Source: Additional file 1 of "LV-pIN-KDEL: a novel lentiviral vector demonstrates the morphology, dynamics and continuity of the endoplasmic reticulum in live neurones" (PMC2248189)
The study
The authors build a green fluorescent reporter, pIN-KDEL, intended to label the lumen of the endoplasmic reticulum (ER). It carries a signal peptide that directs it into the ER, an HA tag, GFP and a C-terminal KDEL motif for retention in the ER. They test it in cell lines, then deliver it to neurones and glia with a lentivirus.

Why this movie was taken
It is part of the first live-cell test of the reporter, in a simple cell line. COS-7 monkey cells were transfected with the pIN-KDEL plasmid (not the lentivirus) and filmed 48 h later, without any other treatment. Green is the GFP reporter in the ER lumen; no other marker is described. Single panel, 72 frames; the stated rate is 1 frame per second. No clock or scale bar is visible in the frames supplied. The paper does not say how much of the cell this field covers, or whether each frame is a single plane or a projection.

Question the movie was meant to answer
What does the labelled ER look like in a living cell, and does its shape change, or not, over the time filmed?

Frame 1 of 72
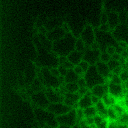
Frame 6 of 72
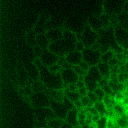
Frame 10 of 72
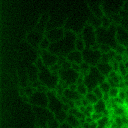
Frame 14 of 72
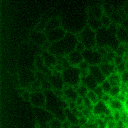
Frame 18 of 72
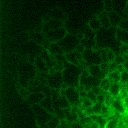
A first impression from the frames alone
The ER front advances into an initially empty margin, then stops along an oblique border. Seen: in frames 1-10 the upper outer edge is ragged, with only faint loose strands beyond it. Meshes appear progressively farther out (frames 17-23, 31-35, 41). From about frames 45-48 to 72 the ER ends along a fairly constant oblique border with a pointed apex, and the meshes lie right against it. This one-way trend over tens of seconds weakens the summary's statement that the outer reach stays broadly similar. Inference: new tubules and loops colonise free cytoplasm until they reach the plasma membrane or an actin-rich edge. Alternatives are that the lamella itself spreads or thins, or that marginal ER comes into focus. The cell edge is not labelled.

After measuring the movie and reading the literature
ER fills a gap while pulling back nearby
In the one cell filmed, within about a minute the outer edge of the endoplasmic reticulum changed unevenly: tubules filled an empty bay at the top, while strands that had reached further out on the neighbouring stretch moved inward.

This is one cell, one movie and one edge, with no membrane marker and no known focal plane, so any cause is inferred. The movie shows a lasting but uneven change in the outer endoplasmic reticulum (ER), not a single front that advances into empty margin.

I divided the upper outer edge into seven segments and measured how far the outermost ER reaches from a line along the late border. In two, by the apex, it moves outward: about 27 px beside the apex in 7 of 7 late windows, and about 10 px next to it in 5 of 7. In two others, on the middle of the edge, it moves inward: early strands lie 10-13 px outside the line, and 7 of 7 late windows lie further in. Three segments are unsettled, one of them changing sign with threshold. The apex end state holds at five of five settings, but when it gets there does not. The inward shift holds at five of five settings in one segment and four of five in the other.

So the first reader is right that an empty bay fills, and wrong that the whole margin was empty. Much of the late border is roughly steady, but the apex meets the top of the image, so whether the ER stopped there is unknown.

Drift, bleaching, repeated frames and display scaling do not explain it. Focus is harder to dismiss. Upper-left ridges become slightly narrower, which counts against my reading. Two observations favour real movement: the early outer strand shifts from about x 37 to 43 while keeping its brightness, and a tubule lengthens across the bay in frames 21-25, although its detection is patchy.

The best reading is ordinary tubule growth, fusion and inward movement (about 70%). A moving cell edge (25%) can coexist with it. A fixed plasma membrane acting as a barrier is unlikely, since ER had been beyond that line. Microtubules or motors were not tested.

The source paper reports tubule formation, lengthening and ring changes, but no outer-edge change in the text or in Fig. 4; Figs 3, 5 and 7 add none. The nearest paper opened models growth and shrinkage in live COS-7 ER. What is left is a measured single example of neighbouring edge stretches moving in opposite directions. The astrocyte and neurone movies cannot test it. More cells, with a membrane marker and z-stacks, would.

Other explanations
1. First reader: ER colonises free cytoplasm until a fixed plasma membrane or actin-rich edge stops it. About 7%. For: late border nearly straight. Against: in 2 of 7 segments early ER lay about 10-13 px outside the line, so a fixed barrier there is unlikely; the apex stop is cut off by the image top.
2. The cell edge itself moves (out at the apex, in on the oblique side) and the ER follows. About 25%, can coexist with the best explanation. For: gain and loss are adjacent and the strand sweeps inward as a unit. Against: nothing seen directly; the edge is not labelled.
3. Focus or tilt change. About 15%. For: epifluorescence, plane or z-stack unstated; upper-left ridges narrow slightly. Against: ridge widths elsewhere show no common trend, lower-left is flat, and the strand moves before it dims. Not excluded without z-stacks.
4. Display scaling or bleaching. Under 3%.
5. Stage drift. Under 3%.

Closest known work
Nearest: PMC11494354 (opened, passages): live COS-7 peripheral ER as a network balancing new tubule growth and tension-driven shrinkage. Same: cell type and elementary events, enough to explain local gain and loss. Differs: bulk network; no outer-edge record in the passages read.
PMC8472773 (opened, passages; review): motor sliding and microtubule-tip attachment extend tubules. Differs: no paired gain and loss at one edge in what I read.
PMC7090928 (opened, passages): reconstituted membrane tubes extend and retract with microtubules. Differs: in vitro.
PMC12527913 (opened, passages): ER shape follows edge curvature in MDCK gaps. Differs: epithelial sheets, longer times.
PMC8355327 (opened, passages): peripheral established tubules are relatively inactive. Differs: Vero and MRC5 cells, not edge position.
Left as new: only a measured example, in one cell, of neighbouring edge stretches changing in opposite directions. Older non-open work on ER and cell-edge movement could not be searched.

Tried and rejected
First Hessian ridge trace failed through boundary effects in the noise region and is not used. Closed-area trace jumps when rings open; its trend (Spearman 0.70, overlapping windows) is not used. At z>8 with 4-frame windows faint strands are lost, and the bay topmost-row measure does not show the rise at that setting (29 early, 31 late). Fine/coarse texture focus ratio fluctuates and does not decide. My earlier by-eye tubule speed of 1-2 µm/s was lowered after the tip detection in a check. The tip kymograph was too noisy.

